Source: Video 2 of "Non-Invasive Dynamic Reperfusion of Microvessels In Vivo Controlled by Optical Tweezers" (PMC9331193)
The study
The authors focus a 1064-nm infrared laser (an optical trap) into small vessels under the ear (pinna) skin of living, anaesthetised Kunming mice, 8 weeks old, and ask how it affects red blood cells passing a junction. They call the incoming vessel Branch I and the two outgoing vessels Branch II and Branch III; before the laser is used, few or no cells enter Branch III.

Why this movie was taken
It is the laser-on recording of an off, on, off series at one junction, about 40 µm below the skin surface. Laser power 221 mW. Single greyscale transmitted-light view, no fluorescent marker, 60x water-immersion objective; the camera is listed as 20 frames per second. The white '+' marks the optical trap, placed at Branch III. The branches are not labelled in the frames. Scale bar 5 µm. The printed clock runs from 00:00 to 03:54; its units are not stated, but the paper traces cells over 4 s, so it is probably seconds and fractions.

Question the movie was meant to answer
With the trap on, how do red blood cells move at the junction, and which branch does each one take?

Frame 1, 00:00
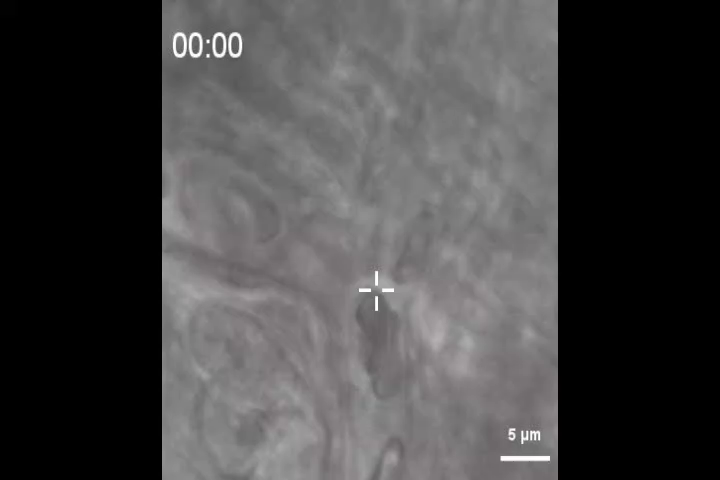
This is a junction of capillary-sized vessels in the dermis of a living mouse ear, where red blood cells travel between thin endothelial walls in vessels only about 5–8 µm wide, close to the size of the cells. Their haemoglobin absorbs light and raises their refractive index above that of plasma, so they stand out without a label. In other microvascular networks, cells at a fork tend to enter the branch with more flow, and the slower branch may receive few cells or none (PMC5114676); this probably explains why Branch III normally gets few or no cells. The experiment asks whether an infrared trap, which draws high-index objects toward its focus, can change that choice against the drag of flowing plasma.

At the start, red cell material already lies at the trap: a dark body about 10 µm long and 4 µm wide has one end at the focus and extends along the vessel below it. Mouse red cells are roughly 6 µm across at rest, so this is either one strongly stretched cell or, perhaps more likely, two overlapping in file. Another cell lies farther down the same vessel, a rounded one sits in the widest vessel, and a fainter profile lies in the third. One frame cannot show flow direction, identify the branches, or tell whether the trap is holding the cell or it is merely passing.

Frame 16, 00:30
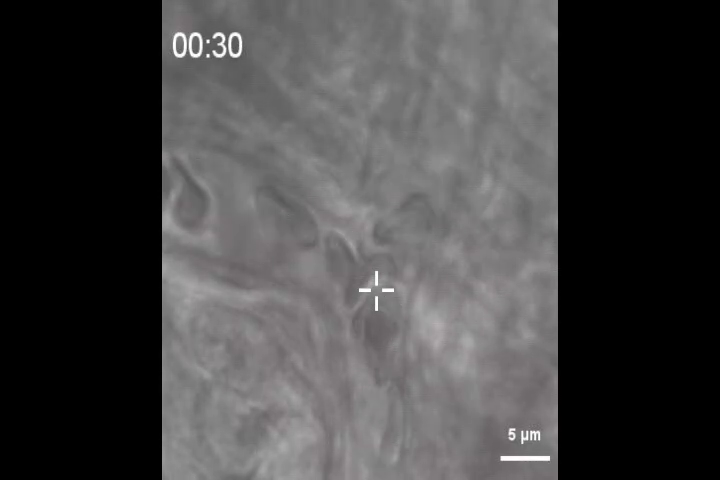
Red cells enter through the widest vessel, which identifies it as Branch I, and they now reach both outlets while some cell material stays at the trap. Cells arrive in a loose train, bent into teardrops by shear and close walls; their spectrin-supported membranes allow this. By 00:30 one cell lies in the opposite outlet, probably Branch II, which had already carried one cell away from the fork by 00:12. Others crowd the fork beside the trap, one pointing into the lower vessel, probably Branch III.

A dark body stays just below the focus for the whole 0.5 s, as expected if the trap is resisting plasma drag, though wall contact could also hold it. A slender cell slides out from under it and moves down the lower vessel, covering about 4 µm by 00:21 (roughly 10–15 µm/s), while a teardrop in Branch I covers about 12 µm in 0.15 s (roughly 80 µm/s). This supports two overlapping cells at the start and slow flow there. A cell nearing the fork at 00:09 probably joined the trap by 00:15, when a new outline surrounds the focus; that outline stays there until about 00:24.

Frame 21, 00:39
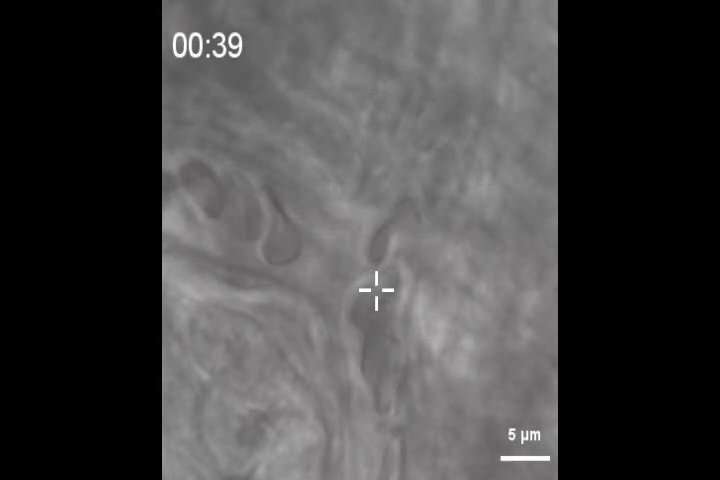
The junction keeps dividing red cells between the outlets, and the trap recruits one cell but not every cell that passes close to it. The cell that pointed into the lower vessel at 00:30 bends around the near side of the focus at 00:33; by 00:36 its outline encloses the focus, and by 00:39 it is continuous with the dark body below, so it probably joined the trap. Meanwhile the second cell in Branch I reaches the fork by 00:36, turns its leading end away from the trap, and by 00:39 is drawn into a thin, bent profile entering the probable Branch II. Its trailing end still lies about 3 µm above the focus. Flow into that outlet is probably pulling the front while the divider, the trap or its neighbours hold back the rear; the frames cannot separate these.

As the trapped body gains cell material at its upper end, its lower tip advances about 3 µm into the lower vessel. A held cell may be stretching under plasma drag, or the newcomer may be pushing an earlier one along. The slender cell ahead also moves on slowly, whereas the teardrop in Branch I covers about 9 µm, so flow into Branch III continues but is slow.

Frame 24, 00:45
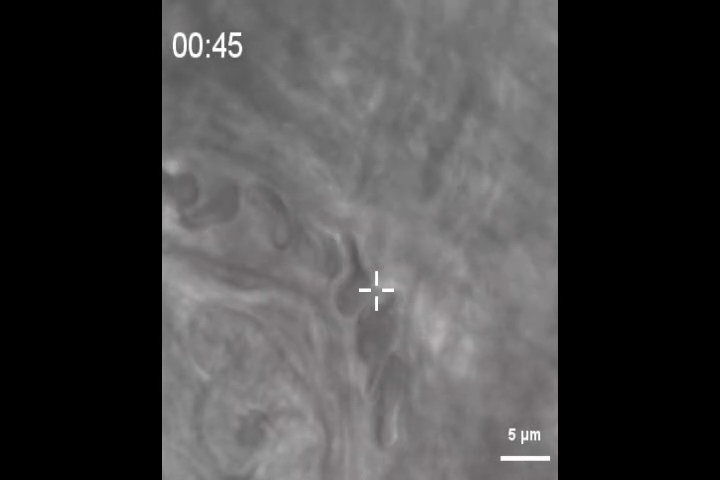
The junction sends successive red cells to opposite outlets. The bent cell pulls clear of the fork and travels roughly 9 µm up the probable Branch II, about as fast as the next teardrop approaches through Branch I. Any hold on its rear was therefore brief or weak, and Branch II seems to carry the faster stream.

The dark body below the trap now resolves into two cells. The lower one has slid some 3–4 µm down the probable Branch III, so the tip advance seen at 00:39 was mainly a cell moving on rather than one held cell stretching. The upper one has also slipped slightly downstream of the focus, so the trap appears to slow it without fixing it in place.

The teardrop now rests against this cell beside the focus, its blunt front turned toward Branch III and its tail trailing upstream. Optical attraction probably helps deflect it, though inflow and crowding could too, and its choice of branch is not settled. Another cell follows closely behind.

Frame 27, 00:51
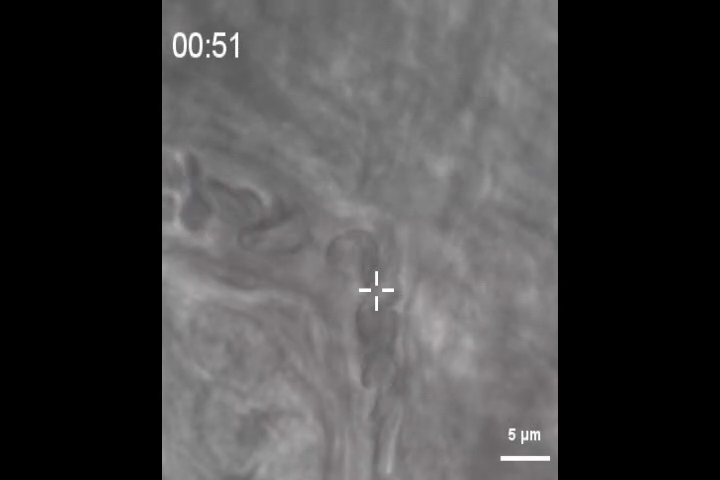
Branch III, the probable lower outlet, takes in the teardrop, settling the choice left open at 00:45. By 00:48 the teardrop has merged with the dark cluster just below the focus, and by 00:51 two rounded profiles lie there: probably the teardrop above, and the former upper cell moved about 2–3 µm downstream. The slender cell ahead also advances by a similar distance, so the file drifts slowly while new cells join at its rear. This favours a trap that delays and recruits cells over one that fixes a single cell, although slow flow and crowding could add to the queue.

The next cell behind the teardrop reaches the focus by 00:48, but then its path is lost among overlapping outlines. By 00:51 another cell, probably the curved one from Branch I, arches across the fork with one end at the trap and the other trailing upstream. Optical pull and uneven flow could both bend its soft membrane this way. No cell clearly enters Branch II during this interval, and Branch I keeps supplying more.

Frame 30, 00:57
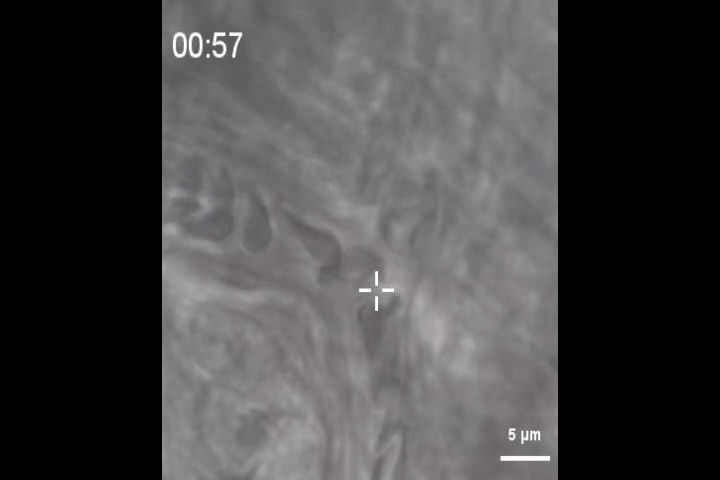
The junction now sends the arched cell into the probable Branch II, so touching the trap again does not commit a cell to Branch III. By 00:54 its body has swung to the far side of the focus, with plasma separating it from the next cell, and by 00:57 one or two bent profiles lie several micrometres inside Branch II. These may be one folded cell, or the arched cell plus the one lost from view at 00:48. Stream drag probably exceeded the optical pull, which weakens steeply away from the focus.

In the probable Branch III, the uppermost cell keeps its broad end beside the focus while its far end tapers downstream. The cells below it fade and drift only slightly. That shape fits a soft cell held at one end and drawn out by plasma, though wall contact could do the same.

Branch I delivers a pale-centred cell almost to the focus, and a hooked teardrop presses against its rear. Neither has clearly chosen an outlet.

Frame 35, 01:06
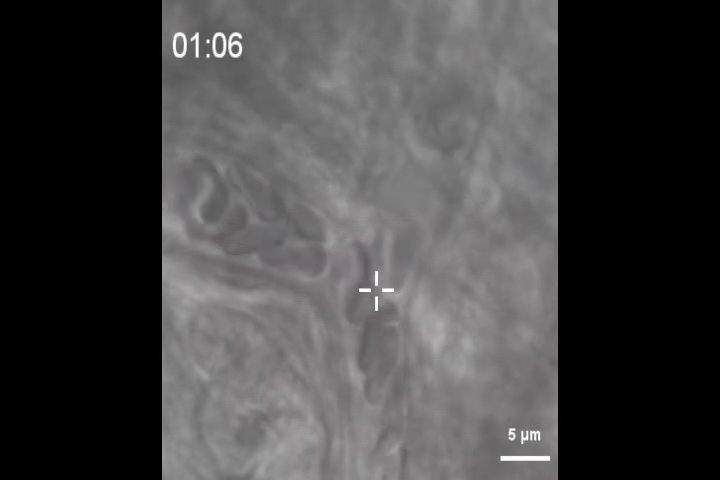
The junction keeps feeding both outlets, and Branch III gains at least one more red cell. By 01:00 the hooked teardrop has its front at the focus and its tail still in Branch I. By 01:03 the body just below has broadened, probably because the teardrop or the pale-centred cell joined it; overlap hides which. That body then drifts about 2 µm downstream by 01:06, so the trap again slows cells without fixing them.

By 01:06 the next two cells appear to part: one bends along the near side of the focus with its leading end inside Branch III, while another lies in the mouth of the probable Branch II. Their positions on opposite sides of the trap suggest that a cell's entry path, plus optical pull, sets its choice.

Branch I now delivers a tight cluster, with cells folded and side by side, so the inlet is not strictly single file. Slow clearance at the fork may add to this packing, but the cells could have arrived already clustered.

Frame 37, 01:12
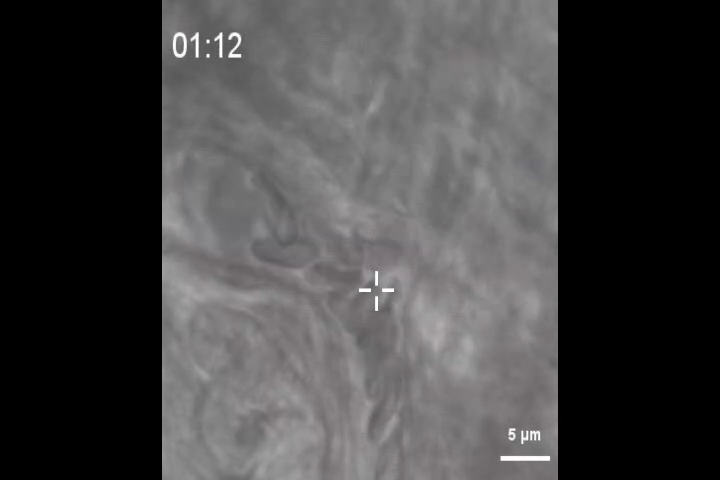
Both cells that parted around the trap now complete their choices, strengthening the idea that entry path matters. The one in the mouth of the probable Branch II travels about 8 µm up that vessel, stretching into a long, blurred profile. The one bent along the near side of the focus rounds up just below it by 01:09, inside the probable Branch III, then merges with the file by 01:12. Over the same interval the file's leading tip advances about 4 µm, so cells keep leaving the trap downstream, about half as fast as their neighbour in Branch II.

Branch I's cluster partly unpacks as it nears the fork, its soft cells sliding past one another into a short queue. By 01:12 one cell spans the fork just upstream of the focus as a broad cap, and another points toward the focus from Branch I. Optical pull, opposing outflows or crowding could each produce the cap shape; its outlet is undecided. Another cell probably slipped into Branch III along the near wall, but overlap hides its entry.

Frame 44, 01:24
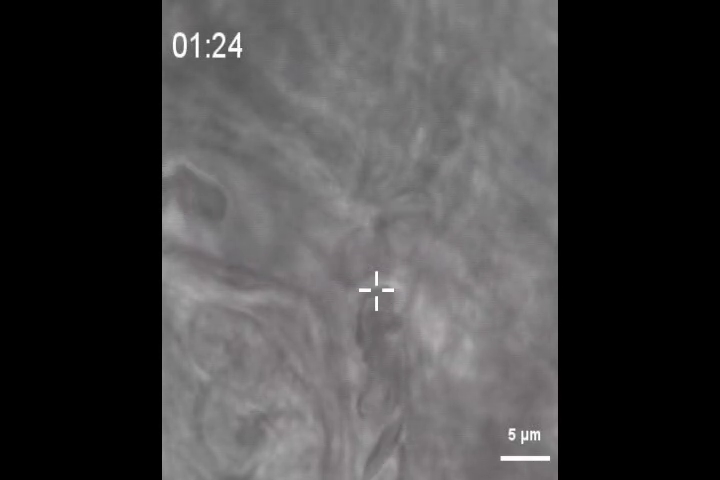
The junction clears Branch I's cluster through both outlets, then the supply thins. By 01:15 the cap-shaped cell bends toward the probable Branch II, so holding a place just upstream of the focus did not commit it to Branch III. By 01:18 a rounded profile sits just below the trap, probably one of the queued cells that entered Branch III, although overlap hides the crossing.

Farther down Branch III, slender cells follow one another downstream, and by 01:24 the once compact file is looser, with clearer separation between a dark upper body, a pale profile and a slender leader. As arrivals dwindle, the leading cells drain away while the dark upper body keeps its upper end beside the focus. This fits a trap that delays the rearmost cell and lets those ahead leave, although fewer cells pushing from behind may also loosen the file.

At 01:24 one faint rounded cell remains just upstream of the focus, having moved about 2–3 µm since 01:21, while a thin bent profile leads into Branch II. These could be two cells or one being drawn out, so its outlet is undecided. Upstream, Branch I holds plasma and one newly arriving cell.

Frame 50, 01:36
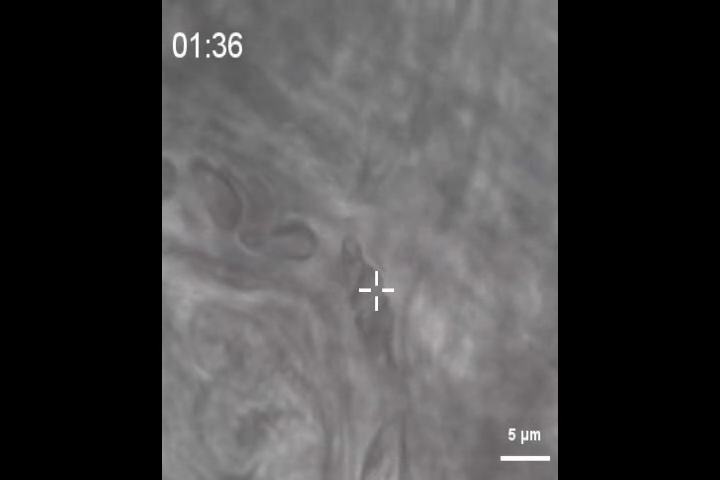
The trap now gives a clear sign of holding a red cell, because the fork empties yet one cell stays just below the focus. The faint cell that was undecided at 01:24 is gone by 01:30, probably into Branch II. With no queue pushing from behind, the cell in Branch III keeps its broad end within 1–2 µm of the focus for about 0.2 s and draws out a tapered tail. The slender cell ahead moves 4–5 µm downstream between 01:30 and 01:36 (roughly 45 µm/s), leaving plasma between them. Optical pull resisting drag explains this well, although wall contact or slower flow close to the fork remains possible.

Branch I then delivers a teardrop whose front meets the trap by 01:36, its tail still upstream, probably on course for Branch III. Behind it comes another folded, tightly packed cluster, including a waisted profile that may be one bent cell or two. Since this packing arrives while the fork is clear, a backed-up junction is probably not its main cause.

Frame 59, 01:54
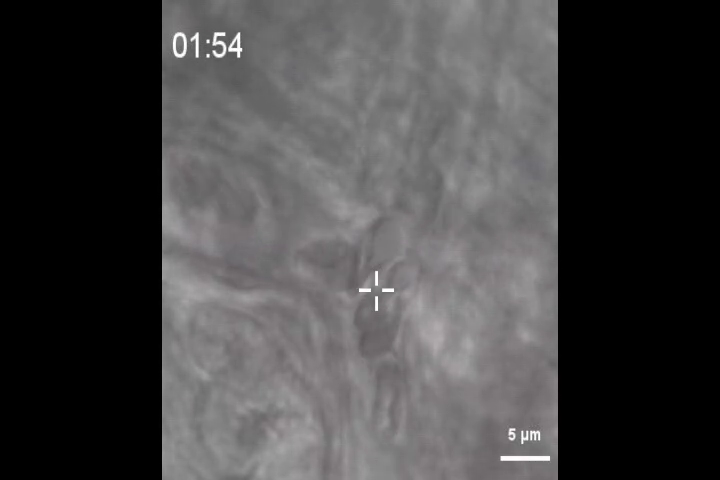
The junction again splits its supply, and the trap in Branch III appears to exchange one red cell for others. The teardrop's front joins the body below the focus by 01:39, as expected, while its tail swings to the Branch II side and still stands above the focus at 01:42. The file's leading tip then advances about 7 µm by 01:54, and by 01:51 two profiles are distinct: a broad one still close to the focus and a slender, pale-centred one moving ahead. The slender cell is probably the one that seemed held at 01:36, so that hold was temporary. Plasma drag plus pushing or shared optical pull from newcomers could have released it.

The waisted profile now looks like two cells. Its leading part hooks over the focus at 01:42, becomes a crescent on the near side by 01:45, and has merged with the body below by 01:48, so it probably entered Branch III. The following rounded part spreads into two lobes at the fork by 01:48; by 01:51 most of it has left, and a faint rounded profile lies inside Branch II, its probable route.

Branch I's dense cluster then spreads across the fork. By 01:54 one pale cell fills Branch II's mouth, a smaller profile lies beside the trap, and a dark cell waits upstream; the last two remain undecided.

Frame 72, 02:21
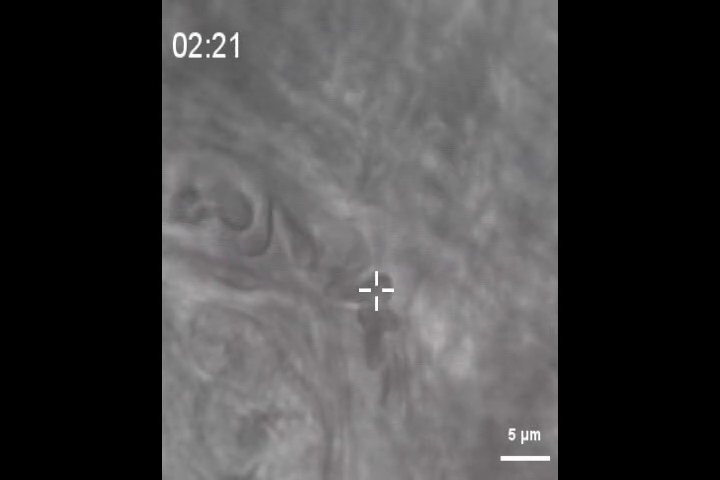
The junction sends at least two more red cells into Branch II while the trap keeps a short file in Branch III. By 02:00 the pale cell from Branch II's mouth has probably become the club-shaped cell about 12 µm inside that vessel, its tail still drawn out by shear, with another profile filling the mouth behind it. One of the two undecided cells probably went this way; overlap hides the other's route. By 02:15 another elongated cell is well inside Branch II.

In Branch III, the leading slender cell leaves after 02:06. From 02:12 to 02:21 the remaining file barely advances: a tapered cell keeps its broad end just below the focus, shifting less than 0.5 µm, with a slender cell beyond. This again looks like optical holding against drag, though the slender cell's similar pause suggests slow flow contributes.

Branch I supplies tightly folded cells. A rounded cell just upstream of the focus at 02:15 is no longer there at 02:18, and it probably left by Branch II. A teardrop takes its place, and by 02:21 its rounded head probably sits at the focus, with its tail or a second cell on the upstream side. What lies at the focus has not yet chosen an outlet.

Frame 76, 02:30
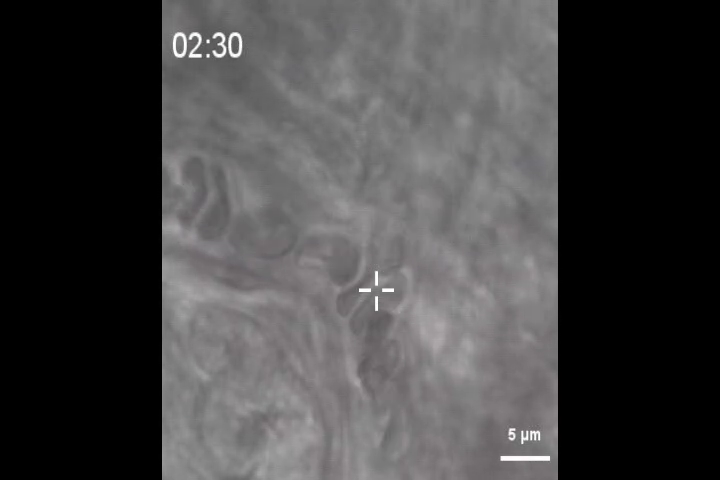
The junction now loads Branch III more heavily, with red cells packing beside one another instead of forming a single slender file. By 02:24 the profile on the focus's upstream side, the teardrop's tail or a second cell, has slipped along the near wall into Branch III. The rounded head at the focus probably went with it or just ahead, since the body just below darkens and broadens, though overlap hides its path. By 02:27 several folded profiles occupy a bundle about 5 µm wide.

The slender leader moves roughly 5 µm downstream by 02:30, while the bundle's tip advances only about 3 µm. The pause at 02:21 was therefore temporary; newcomers pushing from behind may have helped end it.

Branch I's next teardrop reaches the upper side of the focus by 02:27, probably toward Branch II, then becomes hard to separate from profiles at that mouth. A crescent-shaped cell follows and, by 02:30, is probably the one squeezed between the trap and a rounded neighbour, its tip pointing into Branch III. Optical pull and crowding could both steer it there; its choice is not yet complete.

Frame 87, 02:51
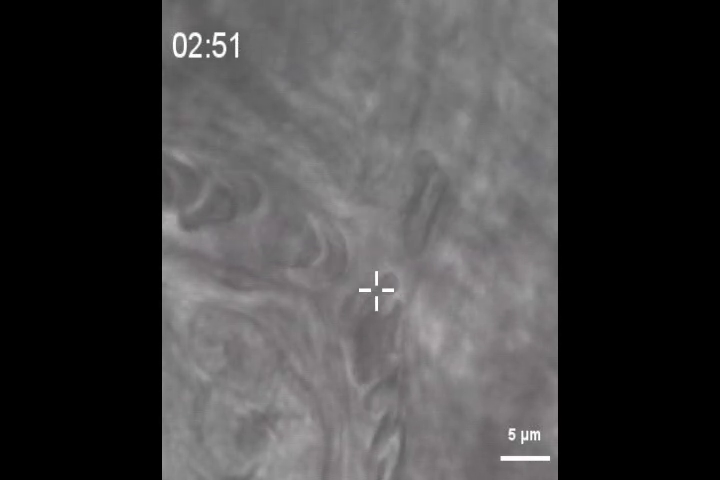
The junction keeps splitting its supply, and Branch III is now filled with red cells along most of its visible length. The squeezed crescent is no longer distinct by 02:36 and probably joined the body below the focus, while another cell is already stretched out well inside Branch II. At 02:45 the parting repeats: a dark wedge-shaped cell on the near side of the trap points into Branch III, as a two-lobed profile fills Branch II's mouth. By 02:51 that profile, one folded cell or two side by side, lies about 10 µm up Branch II, and the wedge has probably merged into the broad body below the focus.

That body still ends 9–10 µm downstream of the trap, whereas slender, overlapping cells continue beyond it. Cells therefore seem to collect near the focus and then thin out as they leave; a narrower lumen, drag or edge-on orientation could explain the slimmer shape.

Branch I brings curved cells to the fork, their outlets undecided, with another folded cluster behind.

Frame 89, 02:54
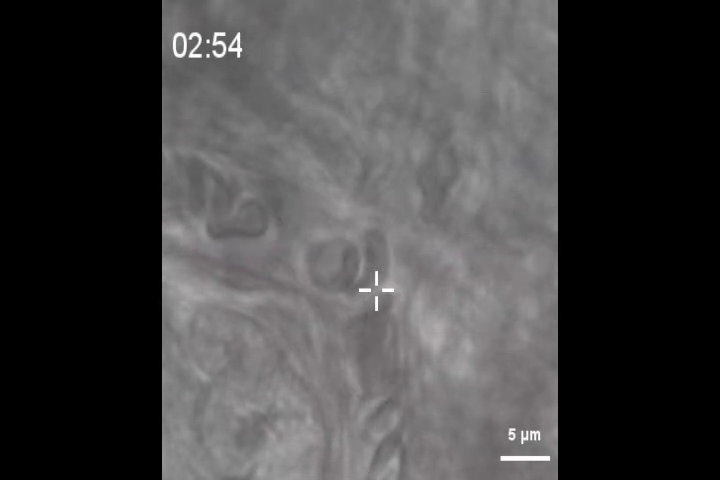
The junction brings its next pair of red cells to the point of choice while both outlets keep carrying earlier cells away. The two curved cells advance together about 4 µm through Branch I. The leader now stands as a narrow profile across the fork, with its lower end at the focus and its upper end toward Branch II; the follower rounds up close behind. The leader may be pinned at one end by optical pull while flow toward Branch II draws the other. In other trapping experiments red cells often turn edge-on to the beam, but this one was already a slim crescent before arriving, so bending by flow is equally plausible. Neither cell has committed.

In Branch III, the slender cells beyond the focus move only about 2 µm, and the broad body stays near the trap, so slow outflow with delay continues. The two-lobed profile in Branch II moves roughly 3–4 µm farther and fades, probably leaving the focal plane. Branch I's folded cluster also approaches.

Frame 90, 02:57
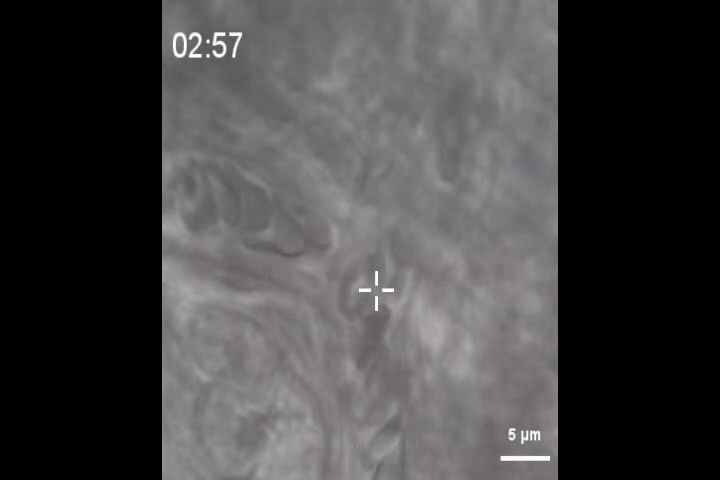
The trap region now separates the two cells that arrived together, and the follower appears to be turning into Branch III. The rounded follower has become a thin crescent bent around the near side of the focus, its lower end reaching the Branch III entrance. Earlier cells on this side went into Branch III, so it will probably do the same, whether steered by optical pull, by its entry path or by both. The leader is harder to trace: a small profile remains just above the focus, with faint outlines toward Branch II and along the far side of the trap. It may be sliding into Branch II or wrapping around the focus.

In Branch III, the body below the trap narrows into a tapered profile, consistent with cells thinning out under drag, while the slender cells beyond advance only 1–2 µm. The cell in Branch II travels another 3–4 µm, and Branch I's cluster front advances about 6 µm, still tightly folded. Cells thus arrive faster than Branch III removes them.

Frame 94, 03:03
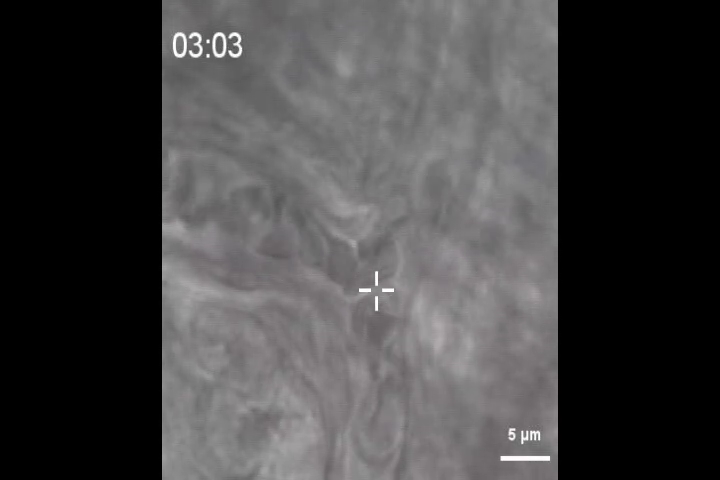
Both cells that arrived together have now left the fork, and they parted around the trap. By 03:00 the follower's crescent is gone from the near side and the body just below the focus has broadened, so it probably entered Branch III as expected. A rounded profile now lies about 9 µm inside Branch II and reaches about 12–13 µm by 03:03. This is probably the leader, so its contact with the trap delayed it at most briefly.

Branch I's tight cluster reaches the fork and begins to unpack. By 03:03 one cell sits just above the focus with a dark arm drawn toward Branch II, while a rounded one touches its upstream side. The arm suggests flow is pulling the first cell that way, but neither has committed.

In Branch III, the dark body stays just below the focus. Farther down, a slender profile gives way to a broad loop, probably a red cell that has turned or unfolded as it drifts downstream, or two overlapping. This weakens a narrower lumen as the reason cells looked slim there.

